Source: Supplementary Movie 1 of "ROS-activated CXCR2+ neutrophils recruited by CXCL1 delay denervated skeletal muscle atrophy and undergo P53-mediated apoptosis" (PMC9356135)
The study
The authors cut the sciatic nerve on one side in mice, which denervates the gastrocnemius muscle without injuring it directly, and ask whether neutrophils are present in that muscle and what they do there.

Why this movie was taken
It is the earliest of a series of live recordings at successive times after denervation. The exposed gastrocnemius of an isoflurane-anaesthetised mouse is filmed by spinning-disk confocal intravital microscopy (10x or 25x objective; which one is not stated for this movie). Red: anti-PECAM-1 given intravenously, marking blood vessels. Blue: fluorescent anti-Ly6G (clone 1A8), applied topically, used to mark neutrophils. Single panel. The printed label "Den(0-2h)" gives the period after denervation; there is no running clock and the frame interval is not stated. The meaning of the yellow arrow is not stated for the movie; in the related figure, yellow arrows mark vessels (large) or muscle fibres (small). Scale bar 10 µm.

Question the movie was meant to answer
In the first two hours after denervation, are Ly6G-labelled cells seen in the muscle's blood vessels, and if so, where are they and how do they behave?

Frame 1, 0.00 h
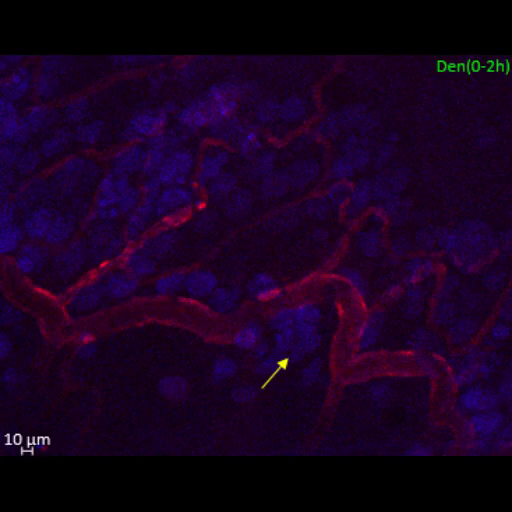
Skeletal muscle is fed by small arterioles that branch into capillaries running among the fibres and drain into venules. In inflamed tissue, neutrophils usually leave the blood from venules: they roll on selectins, arrest through integrins, crawl, then cross the endothelium, partly using PECAM-1 at its junctions. Cutting the sciatic nerve silences the gastrocnemius without wounding it, so any early recruitment would have to come from signals linked to lost innervation, although exposing the muscle can itself activate neutrophils.

Here the endothelium is continuous, and its labelling by intravenous anti-PECAM-1 shows that blood reached this network. A winding vessel about 25 µm wide, probably a venule, connects with capillary-sized branches; its wall is PECAM-1-rich in patches. Most anti-Ly6G signal lies outside the vessels, in dim, rounded bodies and a cluster at the arrow beside the large vessel. Many bodies span 20–30 µm, whereas a mouse neutrophil is roughly 10 µm, so they could be grouped or out-of-focus cells, or other tissue cells holding topical antibody or autofluorescing. A few smaller signals overlap the vessel wall and are better candidates for neutrophils, but one optical view cannot place them inside the lumen, and only later frames can show flow, adhesion or crawling.

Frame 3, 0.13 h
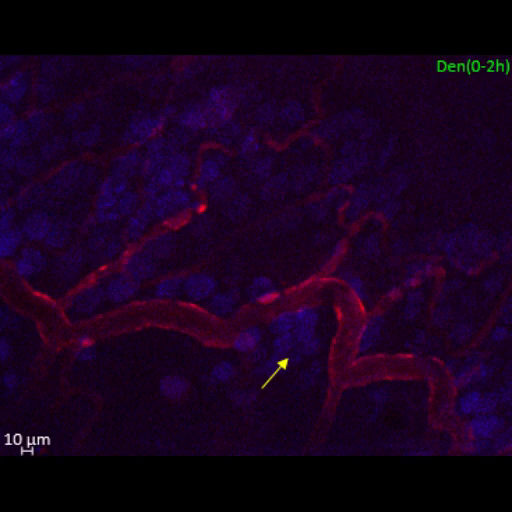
The labelled cells stay where they were: neither adhesion, crawling nor exit from a vessel can be seen in this interval. The venule-like vessel keeps its course and calibre, and the cluster at the arrow and the rounded bodies beside the wall hold their positions. The small body on the venule's upper edge, positive for both anti-Ly6G and anti-PECAM-1, also stays put. Neutrophils carry some PECAM-1 themselves, so this could be an arrested neutrophil, but a perivascular cell or overlap with endothelium would look the same.

In other inflamed venules, crawling neutrophils cover roughly 10 µm per minute, so if the labelled minutes are real, such movement should have shown. Stillness therefore slightly favours resident cells or nonspecific signal for the large bodies, though firmly adherent cells are not excluded, and free-flowing cells would pass between frames. The upper capillaries and nearby bodies fade together, which suggests focal drift rather than lost perfusion or departing cells.

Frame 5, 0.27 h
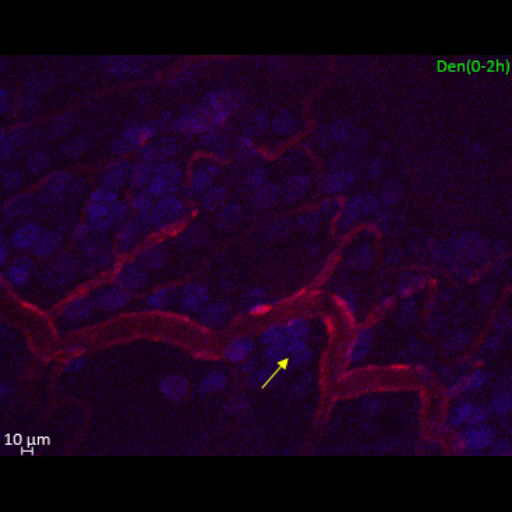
The muscle moves as a block here, and the anti-Ly6G-labelled cells travel with it rather than migrating through it. Between 0.20 and 0.27 h the venule, most capillaries, the arrow-side cluster and the wall-associated bodies shift together, by about 16 µm along the venule and somewhat less in the upper capillaries, keeping nearly the same neighbours. Settling of the exposed muscle or breathing probably causes this. The mismatch between structures suggests tilt or stretch.

The shift also changes the optical section. The cluster now looks lobed, with parts roughly neutrophil-sized, which fits grouped cells but does not identify them. The body on the venule's upper wall stays attached but now looks dominated by PECAM-1, weakening the case for an arrested neutrophil and favouring a bulging endothelial cell or overlapping signals. A small double-positive body on the lower wall near the other branch point fades. Since a PECAM-1-bright capillary spot fades with it, loss of focus is likelier than detachment. No rolling, crawling or exit is visible.

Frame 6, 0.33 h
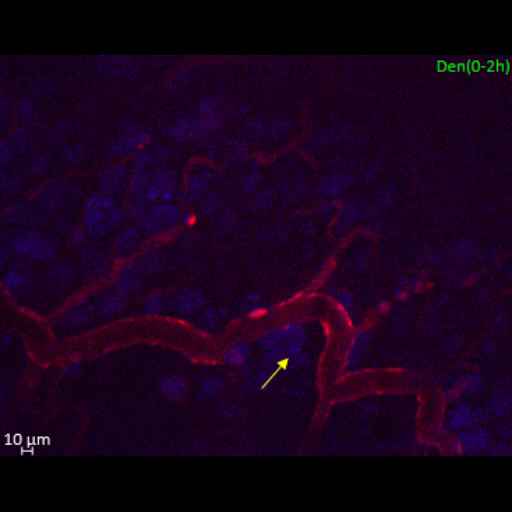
A bright spot on the capillary bed returns after the tissue shift, so it is a lasting structure and not a cell that has just arrived. Where a capillary from the venule meets a loop above, this compact PECAM-1-bright spot, about 6–7 µm across, carries a little anti-Ly6G on one side. It lay at the same place and was nearly as bright from 0.00 to 0.20 h, then lost about half its signal at 0.27 h, which fits focus moving away and back. It moves with the neighbouring loop, so it is not crawling. A neutrophil lodged in a narrow capillary could look like this, but the mostly PECAM-1 signal fits a bulging endothelial cell, or a vessel turning through the focal plane, at least as well.

The double-positive body on the venule's lower wall does not regain its Ly6G signal with this spot; a PECAM-1-positive bulge is left. Its loss is therefore less surely a matter of focus, although tilt could affect the two sites differently.

The tissue has again shifted, by about 4 µm, and many capillaries have dimmed. The branch beyond the venule's bend shows PECAM-1-positive beads: perhaps cells in single file, or endothelial bulges. The cluster and the venule's upper-wall body keep their neighbours, with no visible rolling or exit.

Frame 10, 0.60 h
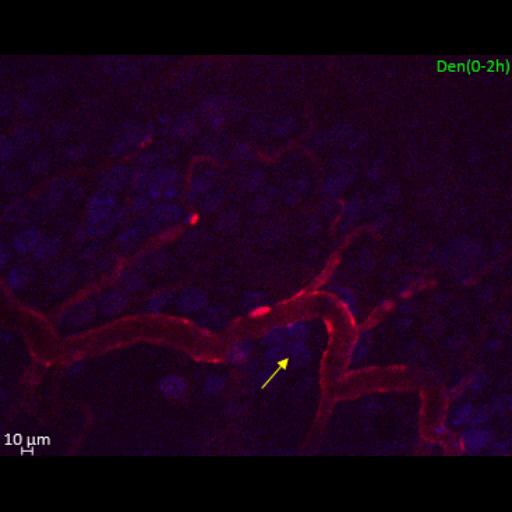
The vessel-associated candidates stay fixed to the vasculature, so this interval again shows no rolling, crawling or exit. The spot at the capillary junction persists throughout, with its small anti-Ly6G-positive side still facing the same way, and it shifts only a few micrometres along with the venule. That persistence argues against a cell briefly squeezing through, but fits either a neutrophil lodged in the capillary or a fixed endothelial bulge or vessel turn. The elongated PECAM-1-rich body on the venule's upper wall is equally stationary, more like an endothelial or perivascular structure than a crawling leukocyte.

The beads in the branch beyond the bend keep their order and spacing, so moving blood cells in single file now look unlikely; endothelial bulges or stalled cells remain possible.

The arrow-side cluster keeps its place but dims, as do many tissue bodies, probably through focal drift or bleaching. A small anti-Ly6G-positive spot becomes visible on the lower far segment of the venule late on; it could be a newly adherent cell, but its arrival is unseen and refocusing would look similar.

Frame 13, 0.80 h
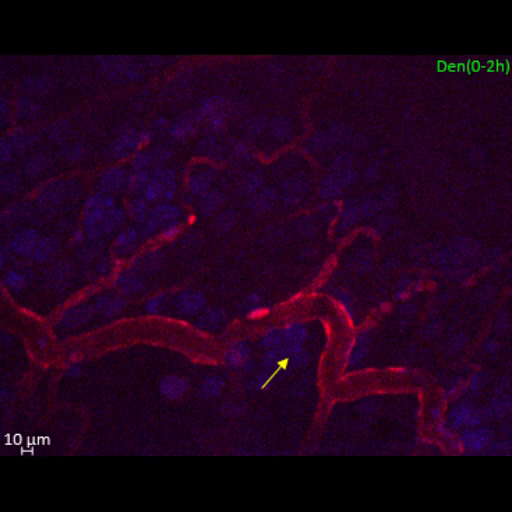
Small neutrophil candidates now begin to show in and along the venule, though refocusing could also reveal them. A faint, compact anti-Ly6G-positive spot lies inside the far branch point at 0.73 and 0.80 h. At 0.80 h another lies within the lumen of the venule's lower far segment, and a third brightens on the PECAM-1-rich upper wall just before it. The spot noted earlier in that far segment is dimmer but still in place, so it may be a retained cell or a fixed feature of the wall. A small Ly6G-positive patch also overlaps the capillary just before the bright junction; it could be a neutrophil in the lumen or a tissue body above or below.

The capillary bed is intact: branches that had faded return along the same courses, which supports focal drift rather than lost perfusion. Because so much sharpens together, the new candidates need not have just arrived. The rounded tissue bodies brighten again too, so focus explains much of their recent dimming, but they remain fainter than at the start, and bleaching or antibody loss may add to it.

The upper-wall body moves only about 3 µm, with the vessel, and the beads keep their order. The junction spot loses most of its Ly6G-positive side, weakening the case for a lodged neutrophil. No rolling or exit is visible.

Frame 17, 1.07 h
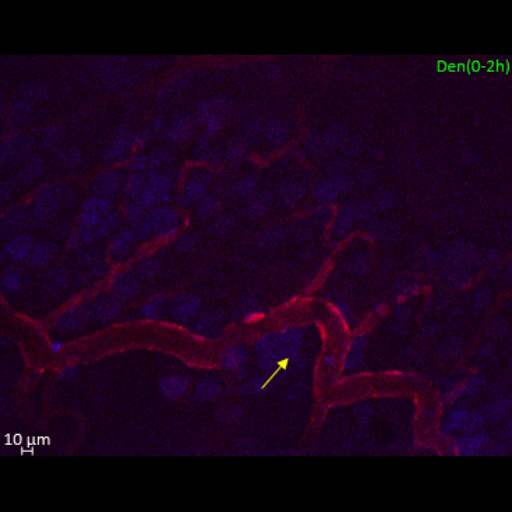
Neutrophils may now be adhering inside the venule; this interval gives the best candidates so far. In the crotch of the venule's far branch point, a compact anti-Ly6G-bright body, about 9 µm long, is present at 1.00 h, absent at 0.93 h, and still there at 1.07 h. Its size, strong Ly6G and lasting position fit a neutrophil captured from blood and arrested where flow divides. The faint spot inside the junction since 0.73 h is still visible beside it at 1.00 h, about 12 µm away, so the bright body is not simply that spot having moved; the faint one is gone at 1.07 h. The venule stays about equally sharp, so refocusing alone explains this less easily, though the arrival was unseen and a cell just outside the wall is possible.

A smaller, dimmer Ly6G-positive spot overlaps the descending limb beyond the bend from 0.93 h. It shifts at most a few micrometres, too little to establish crawling. The spot on the upper wall of the far segment also persists.

The patch before the capillary junction brightens at 0.87 h, lies about 6–8 µm nearer the venule at 0.93 h, and is gone at 1.00 h although its capillary remains visible. A neutrophil moving through the capillary could do this, as could a focal change. The PECAM-1-rich upper-wall body and the arrow-side cluster remain fixed, and no exit is visible.

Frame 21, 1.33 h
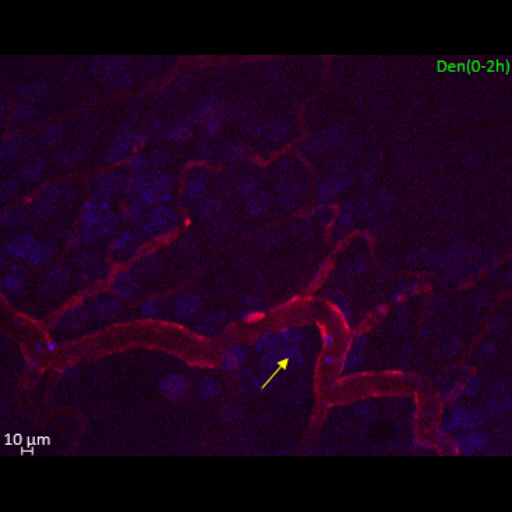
Neutrophils now appear to be collecting on the venule wall and holding on, which strengthens the case for intravascular adhesion. In the descending limb, a second compact anti-Ly6G-bright body, roughly 7 µm across, is present from 1.13 h beside the inner wall, just above the earlier spot. Both last to 1.33 h, the lower fixed and the upper shifting only about 3 µm, close to tissue drift.

The body at the far branch point also remains. It moves gradually, about 6 µm deeper into the junction over the interval while the vessel barely shifts, and becomes rounder, so it may have crept along the wall. At well under 1 µm per labelled minute, this is far slower than the roughly 10 µm per minute of crawling neutrophils in inflamed cremaster venules (PMC4007766). A dimmer Ly6G-positive body lies along the opposite wall of the junction from 1.13 h onward, and another joins the bright one, about 12 µm away, at 1.27 and 1.33 h.

Such stable retention probably reflects integrin-mediated arrest. Cells already adherent could instead be emerging as topical antibody reaches them, and activation by surgical exposure is not excluded. No rolling or exit is visible, and the larger tissue bodies remain stationary.

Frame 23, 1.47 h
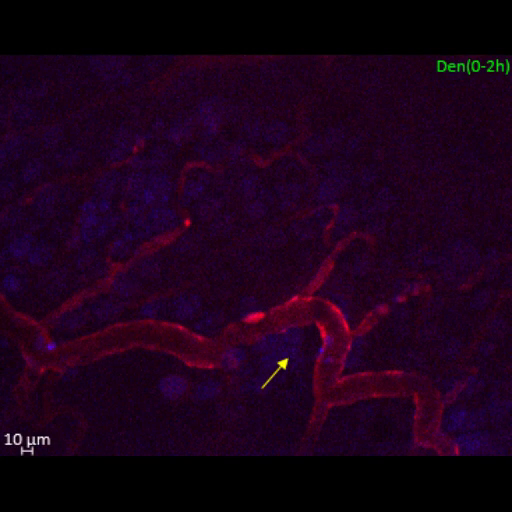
Neutrophil candidates remain held in the venule, and the far branch point keeps more than one. The compact Ly6G-bright body stays in the crotch, moving no more than the vessel, which fits firm arrest. Its dimmer companions dim at 1.40 h but do not leave: the one on the opposite wall keeps its place through 1.47 h, and the nearer one is then stretched along the inner wall of the adjoining limb, beside the bright body. A spreading or slowly creeping neutrophil would look like this, as would two faint cells seen together. The group therefore persists, although their weak signal leaves each identification uncertain.

In the descending limb, the upper candidate keeps its place on the inner wall, while the lower one dims without moving. At 1.47 h a small Ly6G-bright spot appears on the inner wall between them, about 10 µm from each. It could be a newly captured cell or part of one that is spreading, but a single appearance cannot show arrival or crawling.

Many tissue bodies and some capillaries dim again, probably from focal drift, although the venule wall stays sharp. No rolling or exit is visible, and the upper-wall body and tissue cluster stay fixed.

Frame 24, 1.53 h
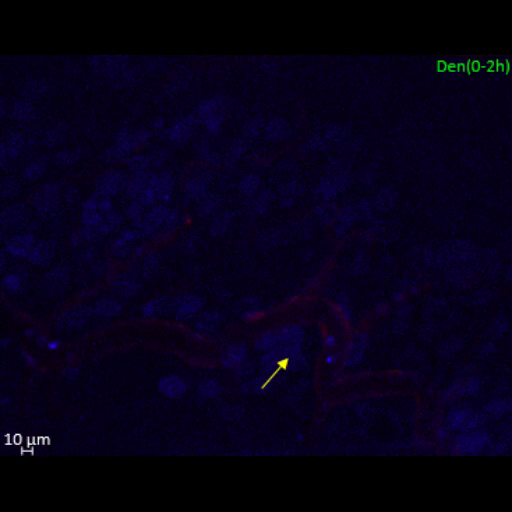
The neutrophil candidates stay held in the venule, and the signal at the far branch point and in the descending limb is now more clearly anti-Ly6G. PECAM-1 dims across the whole network at once while these bodies stay bright, so they are not bleed-through from the endothelium. The same holds for the two dimmer companions at the branch point: both are still there, one along the opposite wall and one just up the adjoining limb. The vessels keep their courses and calibre, so the dimming is probably a change in imaging, not endothelial damage or lost perfusion.

The branch-point body and the upper cell in the limb move only 1–2 µm, with the tissue, which fits continued arrest. The inner-wall spot is gone, and a bright compact body now occupies the dim lower candidate's place, about 10 µm away. One cell may have crawled there, well within known neutrophil speeds, or the lower cell may have refocused as the other left view.

The upper-wall body dims with the endothelium and shows little Ly6G, further weakening it as a neutrophil. No exit is visible.

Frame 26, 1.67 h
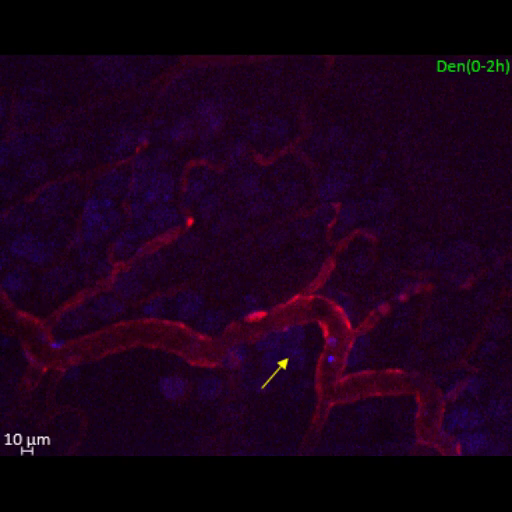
The neutrophil candidates stay put in the venule, so this interval adds evidence for stable arrest but shows no new recruitment. The two Ly6G-positive bodies in the descending limb keep their order and roughly 16 µm spacing, shifting only about 2 µm with the tissue. The lower one has now lasted since 1.53 h, so if a cell did crawl there, it has stopped. With the wall clear again, both lie within the vessel's outline, which fits cells in the lumen or against the wall above or below the focal plane.

The body in the far branch point also stays, but by 1.67 h it is dimmer and flatter. A neutrophil spreading along the wall could look like this, as could a slight focal change.

PECAM-1 returns across the whole network at 1.67 h, along the same courses and together with the background. This abrupt, global recovery confirms that the earlier dimming was an imaging change, with the endothelium still continuous. No rolling or exit is visible.

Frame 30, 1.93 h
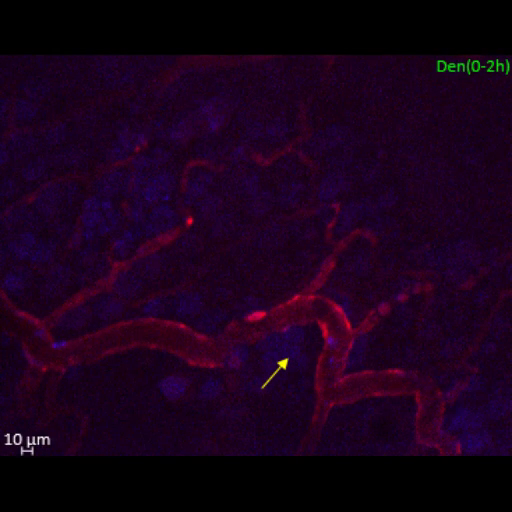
The venule keeps its neutrophil candidates, and the group at the far branch point gives the better evidence for lasting adhesion. The body in the crotch is bright again from 1.73 h and stays elongated along the wall, about 9–13 µm long and 4 µm thick. Its return to full brightness while still flattened favours a neutrophil spreading on the endothelium over a loss of focus. The dimmer body on the inner wall of the adjoining limb strengthens at 1.73 h and lies about 5 µm farther up that limb by 1.93 h, which could be slow creeping. The companion on the opposite wall also remains, as a thin streak.

In the descending limb the evidence is uneven. The lower Ly6G-bright body loses most of its signal between 1.67 and 1.73 h, leaving a dim spot in the same place through 1.93 h. A cell may have detached into the flow above a fainter one, or a single cell may have shifted out of focus. This weakens my suggestion that a cell crawled there and stopped. The upper body remains beside the inner wall, moving only about 2 µm, which fits sustained, probably integrin-mediated adhesion.

The endothelium stays continuous, the beads beyond the bend keep their order, and no rolling or exit is visible. Local signals after denervation and activation by surgical exposure both remain possible causes of the retention.

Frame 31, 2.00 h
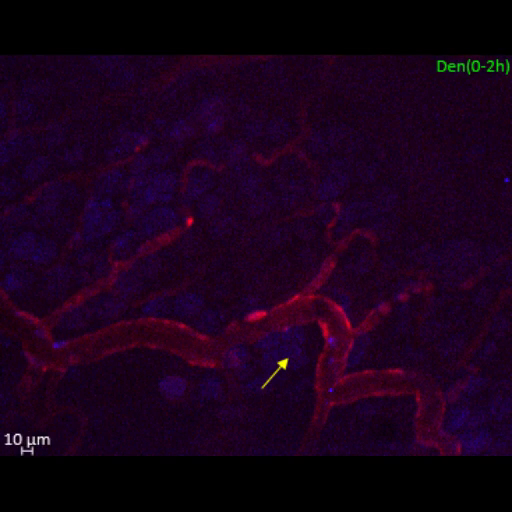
Neutrophil candidates remain few and held in the venule, with no clear new recruitment. The upper Ly6G-positive body in the descending limb and the one in the far branch-point crotch move no more than about 2 µm, and the latter is still flattened along the wall, consistent with sustained arrest and spreading. The lower limb spot stays dim in place. The dimmer bodies on the two walls of the limb beyond the branch point also persist without strengthening, so about five candidates are retained, three of them faint.

A sharp Ly6G-positive speck appears where the descending limb gives off its side branch, about 27 µm beyond the dim spot. It could be part of a newly captured neutrophil, but it is only 3–4 µm across, and a similar speck appears simultaneously outside any visible vessel. Antibody aggregates or image noise are therefore at least as likely.

The endothelium and capillary courses are unchanged. Thus the movie supports a few retained intravascular candidates, without visible rolling or exit; it cannot show whether denervation or surgical exposure caused their retention.

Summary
Neutrophils usually leave the blood through venules, rolling, arresting, crawling and then crossing the endothelium. Here PECAM-1 outlines a winding, probably venular vessel about 25 µm wide and its capillaries, which keep their courses and calibre throughout. The labelled times are nominal, as the frame interval is unknown.

Before about 0.7 h no convincing, lasting intravascular neutrophil is seen, and the large, dim Ly6G-positive bodies in the tissue move only with the muscle, which shifts as a block (about 16 µm at 0.27 h). Faint candidates show in the venule and a capillary from 0.73–0.80 h, as focus also changes. At 1.00 h a compact Ly6G-bright body appears in the crotch of the venule's far branch point. It creeps about 6 µm by 1.33 h, then stays, flattened along the wall from 1.67 h. Two more become established in the descending limb between 0.93 and 1.13 h, the lower fluctuating in brightness. Two dimmer companions lie on the walls near the branch point, one from 1.13 h and one from 1.27 h, the second probably being the one later seen farther up the adjoining limb; both remain at 2.00 h. Other spots come and go. PECAM-1 dimming at 1.53–1.60 h is an imaging change, as it later recovers everywhere together.

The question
Partly answered. Yes, about five Ly6G-labelled bodies probably lie in the venule within the labelled first two hours: one bright and two faint at the far branch point, and two in the descending limb, one of them faint at the end. The frames at 1.07, 1.33, 1.53 and 2.00 h show this best; at 1.53 h their Ly6G signal stands out against dim PECAM-1. They appear adherent, moving at most slowly along the wall, without visible rolling or exit. Numbers rise modestly between about 0.9 and 1.3 h and then hold, though emergence through refocusing or gradual antibody access could contribute. A single optical section cannot prove they are in the lumen, and slow sampling would miss free-flowing cells. Without a sham-operated control, the movie cannot attribute them to denervation rather than surgical exposure. The paper's recordings labelled 2–3 h and 6–12 h show the same vessels with several times more compact Ly6G-positive bodies, so these first cells fit the start of a longer accumulation, with the same limits on its cause.

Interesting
First, the retained cells sit at a branch point and just past a bend. Disturbed flow or local adhesion molecules could favour capture there. Confidence is low, with so few cells; map arrest sites across many venules with flow tracers and P-selectin or ICAM-1 labelling, then block integrins.

Second, the branch beyond the bend carries PECAM-1-positive beads whose order holds from 0.33 to 2.00 h. They could be endothelial bulges, or cells stalled in a poorly perfused capillary. The bright capillary-junction spot is likewise fixed, present from the first frame. The stability is fairly certain, the cause is not; plasma dextran, labelled red cells and a nuclear stain would separate these.

Third, the large tissue bodies are dimmer and wider, often 20–30 µm, than the vascular candidates, never visibly migrate, lose contrast over the movie, and are fainter still in the 2–3 h recording while vascular cells increase. They may be resident cells or structures with autofluorescence or nonspecific antibody, rather than neutrophils; I am moderately confident. Isotype control antibody, unstained muscle, neutrophil depletion and a neutrophil reporter mouse would test this.

